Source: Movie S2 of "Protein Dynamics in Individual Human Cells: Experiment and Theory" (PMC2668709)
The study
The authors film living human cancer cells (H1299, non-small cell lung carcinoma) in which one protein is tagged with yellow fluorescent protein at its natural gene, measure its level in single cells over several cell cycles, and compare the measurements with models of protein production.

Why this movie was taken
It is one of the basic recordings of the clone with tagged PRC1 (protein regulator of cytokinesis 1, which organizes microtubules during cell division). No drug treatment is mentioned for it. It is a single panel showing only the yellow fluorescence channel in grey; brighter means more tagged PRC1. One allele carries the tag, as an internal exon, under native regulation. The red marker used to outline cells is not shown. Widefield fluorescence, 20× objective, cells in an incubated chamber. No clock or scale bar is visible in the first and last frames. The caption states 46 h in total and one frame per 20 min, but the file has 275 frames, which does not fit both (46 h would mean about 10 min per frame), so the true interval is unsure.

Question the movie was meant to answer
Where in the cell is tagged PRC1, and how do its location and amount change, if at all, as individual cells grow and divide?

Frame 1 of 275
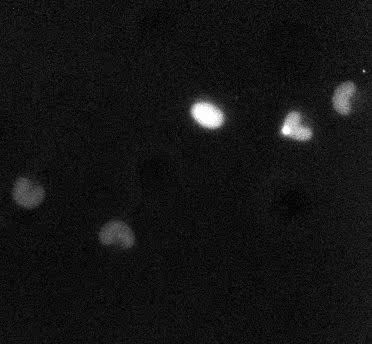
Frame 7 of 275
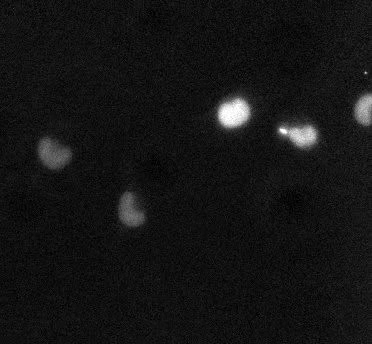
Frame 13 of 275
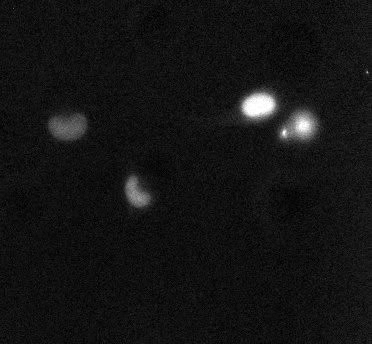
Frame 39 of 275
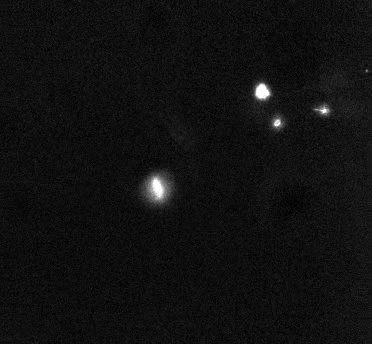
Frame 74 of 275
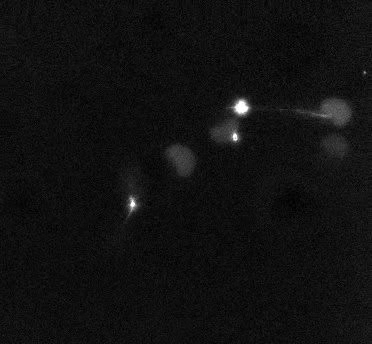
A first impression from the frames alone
One PRC1 remnant lasts through two host divisions as a hollow ring while newer midbodies in the same family are lost. Seen: a structure alternating between rod and hollow ring (clear at 39-55, 118-126, 188-196, 209) is present early and at the end, although mitotic PRC1 hides it around 163-167. The host family's newer first-round midbody dwindles by about 55-63, and its second-round midbody splits and disappears around 204-220. Established knowledge: PRC1 marks the microtubule overlap in the midbody core, whereas classic midbody-ring markers are proteins such as MKLP1 and CEP55. Inference: the old remnant may have lost its microtubule core and kept PRC1 in a stable shell or ring matrix. The same family thus keeps an old remnant while losing newer ones, so age or maturation state, not host identity alone, may decide survival.

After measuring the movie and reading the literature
An old PRC1 ring outlasts newer division remnants
In one cancer-cell family, one small ring of the division protein PRC1, already present as a bright body when filming began, was carried through the whole movie and two cell divisions, while the PRC1 of the same line's two newer division bridges vanished.

The limits come first. This is one body in one field. Its birth was not filmed, no second marker exists, and its identity across the first of two divisions is inferred. The cause of its survival is untested.

PRC1 bundles microtubules in the middle of a dividing cell and then sits in the midbody, the plug in the last bridge between daughters. The source paper says midbody PRC1 passes to one or both daughters and is degraded within hours. One body does not follow that rule.

It is a bright body by its host's nucleus at frame 1 and a rod beside it by frame 7. Mitotic PRC1 hides it at 14-19; a blurred body follows at 20-28 and sharpens into a ring at 29-32. It is then tracked without a break to 152. After the second division it returns beside the new midzone as a ring at 170, leaves with the upper daughter, and is present at 275.

The ring is not an imaging pattern shared by all bright bodies. It was hollow in 47 of 202 unsaturated frames; three other PRC1 bodies were hollow in 0 of 76. In the remaining frames it looked like a rod or was unresolved, and strict rods were few, so a thick shell is not fully excluded. Its light fell about 17%, more than the stated bleaching.

Both newer midbodies of the same line, 2 of 2, lost their PRC1, by frames 56 and 212. That is PRC1's published behaviour in HeLa cells, where it is called transient.

Movie S1 adds a clue. A round phase object lies at the ring: its circularity beat all eight nearby control points in 89 of 227 frames, about 25 expected. Other bodies exceeded chance only modestly. By eye the object juts past the cell outline at times. The best reading is an old midbody remnant on the surface or in a membrane pocket. Protection of PRC1 by that position is inference, and a free drifting body that reached another cell was then lost.

The first reader's idea that age decides survival is not supported. Five of six newer bodies followed lost their PRC1, but one was still bright at the end, and there is only one old body.

Fig S3 reports no PRC1 memory across cycles, a population result that one rare body need not break. Long-lived remnants are known. What is left as new is one PRC1 ring carried through two divisions: a single case of a known kind.

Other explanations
1) Defocused point: about 4%. Against: rod views with steady length; 0/76 hollow frames in other bodies, including the right-hand body of similar width (fit 1.9-2.5 px). Saturated frames could not be tested.
2) Spherical shell or coated vesicle: about 17%. For: round phase body, few strict rods. Against: rod views.
3) Different bodies before and after a mitosis: about 12% first, about 4% second.
4) Not a midbody remnant (cell fragment, phagosome, PRC1 aggregate): about 30%, since origin is unseen.
5) Age decides survival (first reader): not supported, at most 20%. Of 6 newer bodies followed, 5 lost PRC1 (host first and second, left neighbour first, right pair, lower-left), but the left neighbour's second-round body was still bright at 275, 94 frames on. Only one old body exists, and age is confounded with location. Edge and late bodies were not counted.
6) Newer losses are ordinary PRC1 degradation around abscission: about 75%, compatible with the ring. At 204-222 no lasting round phase body was apparent where the second midbody's PRC1 vanished (by eye, inconclusive).

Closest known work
Nearest opened: PMC9656288 (keyword passages). HeLa; PRC1 is a 'transient' midbody protein with low signal 1 h after anaphase onset, while CIT-K, KIF14 and KIF23 persist after abscission, CIT-K as a ring. Same: newer PRC1 midbodies fade. New here: one PRC1 ring lasting the movie and two host divisions.
PMC6639393 (keyword passages): 57% of 14 internalised midbodies still seen at 16 h. Same: long-lived remnants; differs: fed GFP midbodies, no PRC1 ring in passages read.
PMC7994562 (keyword passages): secreted remnants from colon cancer cells; no PRC1 ring tracking in passages read.
PMC13689505 (keyword passages): review; PRC1 in core discs, MKLP1 in ring.
PMC7525647 (abstract only): remnant fates and autophagic removal.
Older reports of remnant accumulation in stem and cancer cells are known from citations and memory, not opened.

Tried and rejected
Defocus artefact. Duplicate frames and background drift. Automatic tracking of the host's first midbody jumped to a neighbour and one seed for the second found nothing; both replaced by anchored measurements. Rod against ring brightness (8,218, n = 5; 10,461, n = 41) is confounded with time and not used. Frame interval: 275 frames in 46 h is about 10 min; divisions near 15 and 169 are then about 25.7 h apart, against 51 h at 20 min and 21.6 h in the paper, so 10 min fits better (inference). Pixel size not calibrated.

